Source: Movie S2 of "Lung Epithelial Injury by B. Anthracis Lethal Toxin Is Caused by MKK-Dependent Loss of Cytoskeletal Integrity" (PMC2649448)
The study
The authors expose primary human bronchial epithelial cells (NHBE) to anthrax lethal toxin (protective antigen plus lethal factor, a protease already known to cleave most MAP kinase kinases) and examine barrier function, the cytoskeleton, cell shape and movement.

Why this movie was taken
It is the toxin-treated half of a pair; Movie S1 shows untreated NHBE cells. Cells on collagen-coated coverslips were starved for 3 h, treated with 1 µg/ml of each toxin component for 48 h, then washed and given medium with growth factors just before filming. The growth factors are applied globally, with no gradient. Single panel, bright field with a 20× objective; no stain or fluorescent marker, so grey levels are optical contrast only. One image per minute for 2 h; the number at top right runs from 00 to 120 and matches minutes. Scale bar (black, bottom right) 20 µm.

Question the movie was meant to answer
How do the shape, edge and position of a toxin-treated airway cell behave over two hours after growth factors are added?

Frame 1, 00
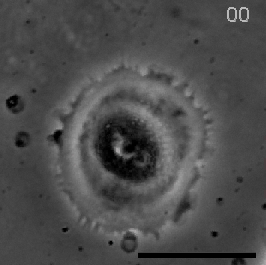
This is a single human bronchial epithelial cell on collagen, with no neighbours in contact. Normally such a cell helps seal the airway lining, and it can migrate to close gaps. To crawl, it must break symmetry: Rac and Arp2/3-driven actin assembly pushes out a lamellipodium on one side, new integrin adhesions anchor it, and myosin pulls in the rear. Growth factors promote this through EGF-type receptors, partly via MEK-ERK and the p38 and JNK pathways, which also tune adhesion turnover. Lethal factor cleaves most of the MEKs feeding those pathways, but not Rac or PI3-kinase directly. Because the stimulus is uniform, the cell has to choose a front itself, so the movie asks whether it can still do so after 48 h of toxin.

At the start the cell is well spread, roughly 26 by 29 µm, and close to radially symmetric. The dark oval of about 11 µm is probably the nucleus and thickest cell body, its curved inclusions possibly nucleoli. Concentric cytoplasm and a thinner lamella surround it on all sides. Short teeth and folds fringe nearly the whole margin, suggesting small ruffles or retraction points, with no dominant front or tail. The cell looks attached and intact, but one frame cannot show whether its edge is active.

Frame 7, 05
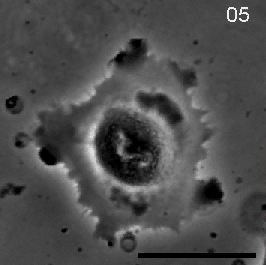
The growth-factor-stimulated cell is breaking its round outline without choosing a front. Within five minutes, protrusions extend from several sides: toward the left, the top and the lower right the margin advances about 4 µm, with smaller lobes elsewhere. Between them the margin draws in by about 2 µm along both left flanks, leaving concave, toothed edges. The nucleus stays in place, so the cell changes shape without translocating.

This answers the open question about the edge: it is active, so toxin has not abolished protrusion. Rac-Arp2/3 actin assembly probably drives the lobes while myosin tension pulls in the weakly anchored margin between them. Dense dark knobs at several tips are probably ruffles folding upward, though blebs are possible; the left one slides down the lobe's edge after minute 2.

Dark patches beside the nucleus gather into a curved band, perhaps a collapsing dorsal ruffle or clustered vesicles. Without an untreated comparison here, the competing lobes cannot yet be blamed on MEK loss.

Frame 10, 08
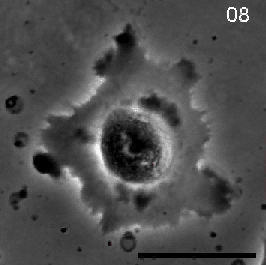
The cell still does not settle on one front: its lobes compete and turn over on a scale of minutes. The top lobe advances about 2.5 µm and forks into two tips, while the lower-right one pushes out 1-2 µm and broadens from a dense knob into a fan, suggesting that folded edge is spreading onto the collagen. Meanwhile the main edge of the left lobe draws back about 1 µm and the lower-left point about 2 µm, probably where adhesions are failing under myosin tension.

The left knob keeps working its way down the lobe's edge: it flattens within a minute, then swells again as a smooth oval about 2 µm nearer the bottom, reaching past the retreating edge. A single swelling could be a ruffle or a bleb, but refiring while shifting along the edge leans toward a ruffle.

The curved band beside the nucleus thins and fragments while a smaller patch darkens on the left; a transient dorsal ruffle seems more likely than a stable organelle, though vesicles remain possible. The nucleus shifts less than 1 µm, so protrusion is still not producing travel.

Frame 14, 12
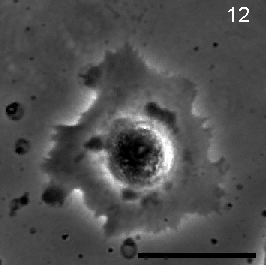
The cell is taking back ground it had just gained while starting new protrusions beside the old ones, so no lobe matures into a front. Allowing for about 1 µm of field drift shared by the debris, the top tip and the lower-right fan each withdraw about 2 µm as their dense knobs flatten, while the right flank just above the fan pushes out a similar distance. Protrusion seems to hop to neighbouring edge, perhaps because new adhesions fail before they can hold a lamella.

The left knob now favours a ruffle over a bleb: it splits, spreads by minute 10 into a flat, toothed lamella, and a new knob then swells farther down that flank. A knob beside the top lobe does much the same.

The patch left of the nucleus moves inward about 2 µm, as retrograde actin flow or macropinosome transport would carry it. The upper band persists, so "transient dorsal ruffle" was too confident; vesicles fit at least as well. The nucleus still moves less than 1 µm.

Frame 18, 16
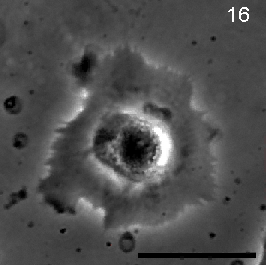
The cell is drawing material in around its nucleus while its edge keeps switching sites. The patch left of the nucleus travels another 2 µm or so inward, a smaller one below it disappears at the rim of the cell body, and the upper band pales and breaks up. Inward movement from more than one side fits centripetal actin flow or macropinosome transport. Over the same minutes the thick cell body widens about 2 µm leftward and encloses the left patch, while its dark core contracts without clearly moving. So the dark oval I called the nucleus probably marks cytoplasmic thickness as much as the nuclear boundary.

At the lower left, the knob spreads by minute 14 into a toothed lamella that partly fills the neighbouring notch, again behaving like a ruffle, then refires at the lobe's tip by 15 and along its lower side by 16. The upper-left knob instead grows denser and bulges outward, perhaps lifting off the collagen. Meanwhile the top and lower-right tips withdraw about 1 µm, so new edge still replaces old and the cell goes nowhere.

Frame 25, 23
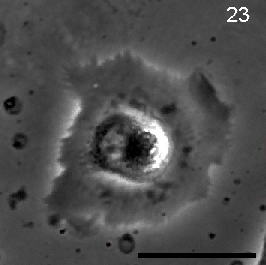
The cell is converting its dense edge folds into flat lamella while opening a new protrusion site, so it reshapes without travelling. The upper-left knob swells until minute 17, then spreads by 19-21 into a thin, toothed sheet. That weakens my guess that it was lifting off and favours a ruffle settling onto collagen. The lower-left knob stays dense until about 21, then thins into a veil that partly fills the notch. On the right flank, a small spot enlarges from minute 17 into a broad fan reaching about 4 µm out. By 23 its dense ridge has run some 8 µm up the margin to the upper-right corner while the lower part of the fan retreats, so the protrusion itself travels along the edge. The left flank and lower-right tip withdraw 1-2 µm. Rac-driven actin assembly probably still fires at separate sites; the cell body stays put.

Around that body, the upper band gives way to scattered small patches, more like vesicles, perhaps macropinosomes, than one ruffle. Inside, the left patch spreads into a crescent beside a widening pale zone with darker inclusions, possibly the nucleus coming into view, or a vacuole.

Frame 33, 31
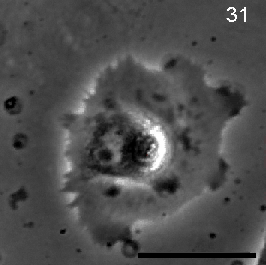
The cell is becoming lopsided: its left side withdraws while the right pushes out, though the thick cell body does not follow. The upper-right fan's ridge breaks up by minute 26 into two horns with a retreating notch between. The upper horn spreads into a lamella about 3 µm beyond the old margin, while the right one swells into a dense knob about 2.5 µm farther out. Meanwhile the upper-left lamella pulls in about 5 µm and the lower-left corner about 3 µm, leaving toothed edges, probably where adhesions resist myosin tension. Yet a bottom fold travels rightward along the margin and fans out by minute 30, and a new lower-right knob appears, so fronts still compete.

Several small patches below the cell body merge into one by about minute 28, favouring fusing or clustering vesicles over ruffles. Inside, one inclusion sharpens into a dense, round spot within three minutes. A nucleolus in a pale nucleus is plausible, but that speed suggests it is coming into view as the body flattens; a vesicle remains possible.

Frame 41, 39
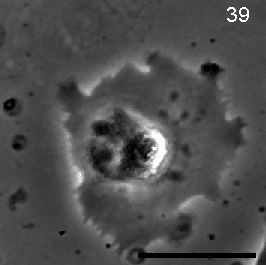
The cell's rightward bias does not last: the upper-left flank, which had been withdrawing, pushes out again, so no front has been consolidated. A small bump there grows from about minute 32 into a blunt lobe and moves some 5-6 µm upward along the margin. The bottom fold runs the other way, about 12 µm toward the right at roughly 1.5 µm/min, and leaves a new arm of lamella behind it. In Dictyostelium, actin assembly can sweep laterally as excitable waves that widen a protrusion [PMC6413885]. Something similar probably operates here, with opposing directions arguing against one rotating wave. The right knob flattens into a toothed edge by minute 35, others form nearby, and the lower-left corner pulls in 2-3 µm.

The smaller of two patches below the cell body moves inward and is absorbed by about minute 36, as is one above. The larger slides up beside the body and shrinks but has not merged by 39. This favours vesicles, possibly macropinosomes, carried centrally. The round inclusion keeps its place but blurs late, consistent with a nucleolus, though not proof. The body still does not travel.

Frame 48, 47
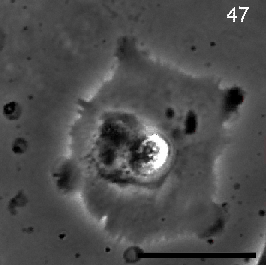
The cell pulls its margin into a polygon whose corners protrude while the sides stay short of them, yet it still lacks a single front. Three dense protrusions travel along the edge: the top one leftward and the upper-right one downward, about 5-6 µm each, while the bottom fold continues rightward some 6 µm and closes the notch beside its arm by minute 44. These opposing paths support several independent actin waves. Meanwhile the upper-left lobe and right flank withdraw about 3 µm, probably under myosin tension. A rounded lobe erupts from the left flank within about a minute, fast enough for a bleb, although a ruffle remains possible.

Near the cell body, small patches condense by minute 44 into a dense body about 4 µm long, while another moves inward about 2.5 µm, consistent with vesicles clustering or fusing as they travel centrally. The body's left rim becomes granular, probably as thinning cytoplasm exposes organelles. The body does not travel appreciably.

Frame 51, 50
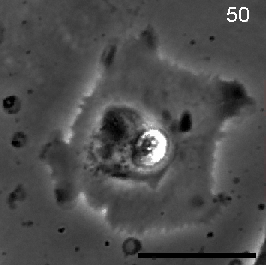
The cell is splitting its protrusions into pairs that spread sideways, another way of failing to keep one front. Within a minute the left lobe opens into a flat, toothed lamella. Its dense edge then separates toward the upper and lower ends, leaving a sheet about 2 µm farther out with a knob at its lower end. This corrects my suggestion of a bleb: a spreading ruffle fits better. The top protrusion likewise broadens and gives rise to two dense folds, 3-4 µm to either side, as expected if an actin wave runs both ways from its origin. The upper-right knob opens into a pointed fan, advancing 1-2 µm.

As the lower-right ruffle fades, a round patch about 2 µm wide appears behind it. This could be a macropinosome sealed from the fold, though its formation is not resolved. Near the cell body, the dense vesicle-like body and its smaller neighbour move about 1.5 µm inward, while the body itself stays essentially in place.

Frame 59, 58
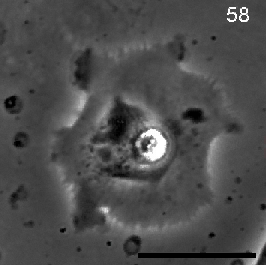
The cell carries its split protrusions further apart, gaining edge without gaining a direction. The two top folds diverge about 5 µm each, one down the upper-left flank and the other toward the right, leaving a continuous toothed lamella between them, which strengthens the reading of actin waves running both ways from one origin. The lower-left knob meanwhile travels about 6 µm toward the bottom margin, fanning out by minute 58 and narrowing the notch there to a small gap. In exchange, the left lobe's outer edge withdraws about 2 µm and the upper-right fan thins and recedes by minute 53.

Behind that fan, small patches appear around minute 54 and condense by 58 into a dense body, while the earlier one moves inward and fades. Repeated formation behind a collapsing ruffle fits macropinosomes clustering, though dorsal folds remain possible. The lower-right patch, however, vanishes by 53, weakening my macropinosome suggestion there.

The cell body barely moves but draws up into a pointed apex, probably under cytoskeletal tension.

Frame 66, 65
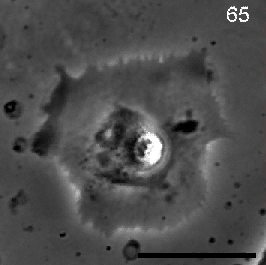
The cell shifts its most active edge to the left flank, where travelling folds turn a concave notch into lamella. The upper-left fold spreads down into that notch between minutes 59 and 62, moving its margin out about 5 µm. New dense folds then rise along the fresh edge, the lower one reaching some 3 µm beyond the old left lobe by 65. Such rapid filling suits actin waves advancing along the membrane more than a slowly built, stable front.

Where the fold has left, the upper-left corner draws in 2-3 µm, probably because adhesions there do not outlast the actin push. The opposite top fold moves about 4 µm around the upper-right corner, while the lower-left one flattens and fades and the right point thins.

The dense body drifts another 1.5-2 µm inward, continuing the vesicle-like pattern. The cell body's apex blunts and its dark core thins, exposing a pale, dark-rimmed spot, perhaps a vacuole. The earlier pull was therefore temporary, and allowing for field drift, the body still does not travel.

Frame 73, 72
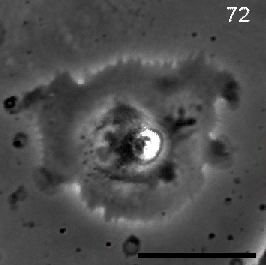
The cell now protrudes on opposite sides at once, so its pushes oppose each other rather than move it. On the left, the dense folds flatten by minute 67 into one toothed sheet, which fills out about 2 µm, while new folds work toward its two ends. The upper one darkens at the corner, then shoots out as a narrow arm in the last two minutes; the lower one fans over the neighbouring concave margin. On the right, the travelling fold rounds the corner as a dense lobe about 4 µm farther out. The thin point below it withdraws about 3 µm, and a rounded lobe swells beside it from minute 70, either ruffle or bleb. The top and bottom margins draw in 1-2 µm.

Two small patches below the body merge and reach its rim, again suggesting vesicles carried inward, while the older dense body thins and branches. The pale spot's rim opens by minute 70, so a sealed vacuole now looks unlikely. The body still does not travel.

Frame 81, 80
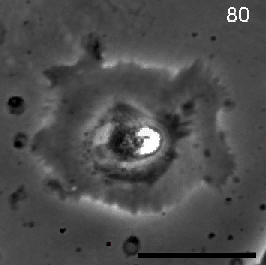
The cell keeps replacing protrusions almost as fast as it loses them. Its upper-left arm reaches a piece of debris, thins to a tether by minutes 76-77 and withdraws by 79, leaving the particle about 0.7 µm closer. The arm probably gripped and tugged it, so traction survives but anchorage does not. From minute 75 a fold rises in the neighbouring notch and splits into a leftward horn and an upper lobe reaching about 6 µm beyond the old margin. The lower-left fold surges outward, then runs into the bottom notch and fills it by 77, again like an actin wave. On the right, the rounded lobe opens into a toothed fan, favouring a ruffle over a bleb, while the lobe above recedes about 2 µm.

The branched dense body becomes a row of parallel bars by 75-76. That fits dorsal folds better than the vesicles I favoured for it. The patch below merges with the body's rim; the body still does not travel.

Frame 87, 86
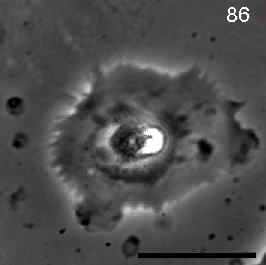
The cell briefly becomes lopsided toward the right, now its strongest bias, but a competing protrusion at the lower left soon undercuts it. Both new upper-left protrusions collapse, leaving a thin remnant at minute 83 and nothing by 84, and the left flank draws in 3-4 µm. Its toothed edge suggests myosin tension peeling the membrane from adhesions that let go one by one. On the right, dense folds flank the notch by 81, merge into one ridge by 84 and then advance about 4 µm beyond the old margin, while the lobe below recedes. From 84 a lower-left fold opens into a fan about 4 µm long.

Behind the changing right edge, a small patch enlarges in place into a dense body; a dorsal fold or clustering macropinosomes are both possible. Other patches gather behind the withdrawing upper-left edge, and granules move inward at the lower left, consistent with centripetal flow or transport. The cell body shifts only about 0.5 µm rightward, so even this bias gives almost no travel.

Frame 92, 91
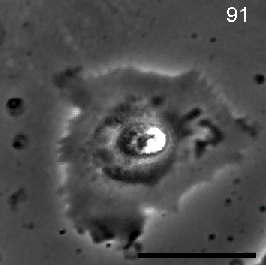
The cell abandons its rightward bias and shifts its strongest protrusion to the lower left, again without following through. On the right, the dense ridge breaks up by minute 88-89, and the margin there draws back about 2 µm. The lower-right edge becomes scalloped, as expected where myosin tension pulls membrane between surviving adhesions. At the lower left, the fan widens from about 8 to 12 µm, its folds moving toward both ends and its tip gaining 2-3 µm, consistent with outward-running actin waves. Its outer corner bulges by 89 but is already withdrawing by 91. From about 88 a separate upper-left arm extends some 6 µm, while the flank between them retracts.

Behind the collapsing right edge, the dense body persists to 90, then shrinks as neighbouring patches join it in an angular, branching band. This favours dorsal folds over the macropinosome cluster I had left open. The body shifts only about 0.5 µm farther right, away from the new lobes, so protrusion and translocation remain uncoupled.

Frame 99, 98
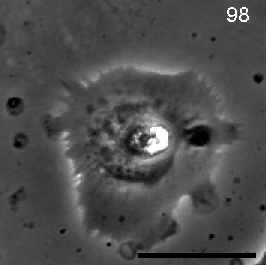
The cell again trades its lower-left front for scattered protrusions, as folds run off that fan in step with the edge behind them giving way. Its dense folds flatten by minute 93; the right-hand one then travels about 6 µm along the bottom margin and begins to fill the notch, while the left flank draws in 2-3 µm. The upper-left fold likewise moves down its flank, leaving spiky edge that suggests retraction around surviving adhesions. On the right, the margin peels back 3-4 µm on either side of a narrow arm. Below it, a knob seen at 96 opens within two minutes into a thin, round sheet about 5 µm across, probably a new lamella, though a bleb is possible.

The branching band contracts by 94-96 into one dense oval about 4-5 µm long. Dorsal folds gathering inward could do this, but a macropinosome cluster is again plausible. Small spots appear where the fan faded, possibly vesicles. The bright core shifts under 1 µm rightward; the body's outline hardly moves.

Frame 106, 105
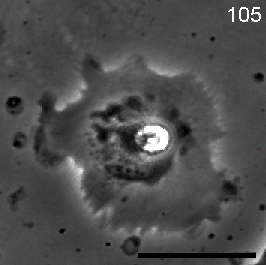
The cell swings its strongest protrusion back to the left, where one ruffle repeats the cycle of swelling, opening and splitting. The left knob becomes dense by minute 100, fans out by 102, then divides into two folds running to opposite ends, leaving a lamella about 12 µm wide that reaches 4-5 µm beyond the neighbouring flank. This again fits actin waves spreading both ways from one origin. At the lower right, the thin round sheet turns toothed within a minute, favouring lamella over bleb, and joins the arriving bottom fold to fill the notch by 102. In exchange, the lower-left corner and right arm withdraw 2-4 µm, while a new upper-left lobe extends about 4 µm.

The dense oval splits into parallel bars by 100, then shrinks and shifts about 2 µm inward, favouring dorsal folds over macropinosomes. Separate patches above the body gather into a dense chain, possibly vesicles. The bright core widens leftward, but the body still does not travel.

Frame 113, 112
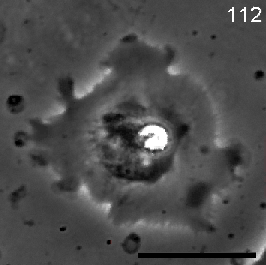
The cell now drives its largest advance at the top, again through the swell-open-split cycle, while older fronts disperse sideways. The small pointed tip there swells from minute 106, opens into a fan by 108 and widens to about 12 µm, reaching some 3-4 µm past the old tip. Its dense edge then separates into two folds, as expected of actin waves spreading from one origin. The left lamella's two folds likewise keep diverging: one becomes a narrow upper arm, the other moves about 5 µm down the flank and fills the concave margin. The right knob travels about 5 µm upward. In exchange, the upper-left lobe collapses by about 4 µm and the lower-left corner pulls in 2-3 µm.

Behind the lower-right edge, a dense oval about 4 µm across builds from minute 107, either a dorsal fold or clustered macropinosomes. The chain above the body compacts and moves 2-3 µm inward, consistent with centripetal flow or transport. The body's left rim tightens, but the bright core stays put.

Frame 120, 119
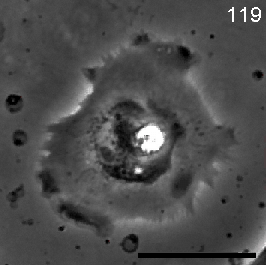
The cell ends much as it began: it protrudes vigorously at several sites but does not move off toward any of them. A lower-left fold runs along the margin into the bottom notch between minutes 113 and 116, fills it and fades. By 118 a dense line edges the new lamella, and by 119 it has become a fold about 8 µm long with a thin veil spread 1-2 µm beyond it, suggesting actin assembly refired there. At the top, the two folds keep diverging and the right one advances its corner about 3 µm. Meanwhile the upper-left arm thins to fine fibres by 114 and vanishes, probably as its last adhesions release, and the lower-right margin peels back 3-4 µm into teeth.

The dense oval there follows about 2-3 µm inward without splitting into bars, so it could be clustered macropinosomes or a dorsal fold. The bright core shifts less than 1 µm.

Actin assembly, contraction and transient grip thus appear to survive the toxin; stable polarity does not appear. Disrupted MEK signalling may contribute, but only the untreated cells can test that.

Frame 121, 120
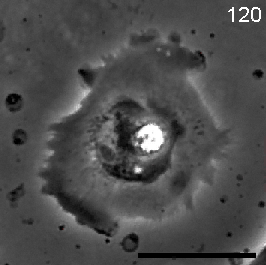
The cell ends the recording still remodelling its edge at several sites, with the bright core staying put. In this last minute the separate lower-left folds broaden into a nearly continuous dense band about 14 µm long. The thin veil that lay outside them draws in by 1-2 µm at its left part, leaving the band at a ragged edge. Contraction or ruffling backward of a poorly anchored lamella could explain this, so the thickening is not simply an advance.

Meanwhile the dense part of the top-right fold moves outward by about 2-2.5 µm, mostly catching up with a thin sheet already ahead of it, so the margin itself gains only about 1 µm. A small knob appears between the top folds, and the upper-left corner darkens and extends about 1 µm. The left teeth retract about 1 µm. The dense oval fades with little displacement, slightly favouring a flattening dorsal fold over a macropinosome cluster.

This toxin-treated cell therefore remains motile at its edge without translocating; the cause needs the untreated comparison.

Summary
A bronchial epithelial cell crawls when actin assembly, adhesion and contraction are organised into one lasting front and a rear. Here growth factors arrive uniformly, so the toxin-treated cell must choose its own direction. It starts nearly round (minute 0) and breaks symmetry within 5 minutes, but on several sides at once. Its protrusions then repeat a cycle: a dense ruffle swells, opens into a toothed lamella, often splits, and runs along the margin while the edge it leaves draws back. This is clear for the left fold, which can be followed, flattening and refiring, from the left flank around the bottom to the lower right (2-47, roughly 40 µm), for the paired top folds (50-58) and for the late top fan (105-119). Rac-Arp2/3 assembly and myosin tension probably drive the two halves of the cycle. Brief biases arise toward the right (about 23-31 and 81-86) and lower left (84-91), but none lasts. The cell's footprint grows by roughly 15-20%, mostly in the first 5 minutes, and then changes little while its outline keeps reshaping. The untreated cell of the paired movie behaves differently: it keeps a smooth, broad lamella, consolidates one front with a narrowing rear, and its nucleus travels about 16 µm in the same 2 h. The toxin-treated cell thus lacks not protrusion but a front that lasts.

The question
The cell changes from a nearly round, finely fringed disc (00) to an irregular polygon with shifting lobes (23, 58, 91, 120). Its edge stays active throughout: lobes commonly advance 2-6 µm, then retract or move sideways within minutes. Its position hardly changes. After correction for field drift the cell body ends within about 1 µm of where it began, and no stable front or tail forms. The movie answers the descriptive question clearly for this one cell. What the toxin does is answered only partly. Compared with the untreated cell, the contrast in persistence and travel is large, and another toxin-treated cell and one under combined MKK/MAPK inhibitors also ruffle densely at many sites in companion movies. That is consistent with lost MEK signalling, but these are single cells, and this movie itself reports no MEK activity.

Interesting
1. Ruffles travel along the margin in opposing directions and often split into diverging pairs (2-58, 105-119). This could mean excitable actin waves with several origins; in Dictyostelium, lateral waves widen protrusions, and a cell in which the signalling waves are suppressed but actin assembly is kept high stays immobile with ruffles around its whole edge [PMC6413885]. I am confident of the movement, moderately of the mechanism. Image LifeAct and a Rac or PI3-kinase reporter with edge kymographs, with and without toxin.

2. Dense structures form behind changing or collapsing lamellae, then move inward, branch or break into bars (54-76, 84-100). They could be dorsal actin folds or clustered macropinosomes. I am unsure, and both may occur. Fluorescent dextran uptake with a membrane and actin marker would separate them.

3. A bright core, absent at minute 0, appears as a crescent by 12-16, rounds up by about 47 and persists to 120, while the dark oval beside it contracts and the surrounding cell body becomes granular and angular. It could be a domed thick region, a vacuole or the nucleus; saturated optical contrast prevents a choice, so confidence is low. Use nuclear and membrane dyes with confocal height measurements.

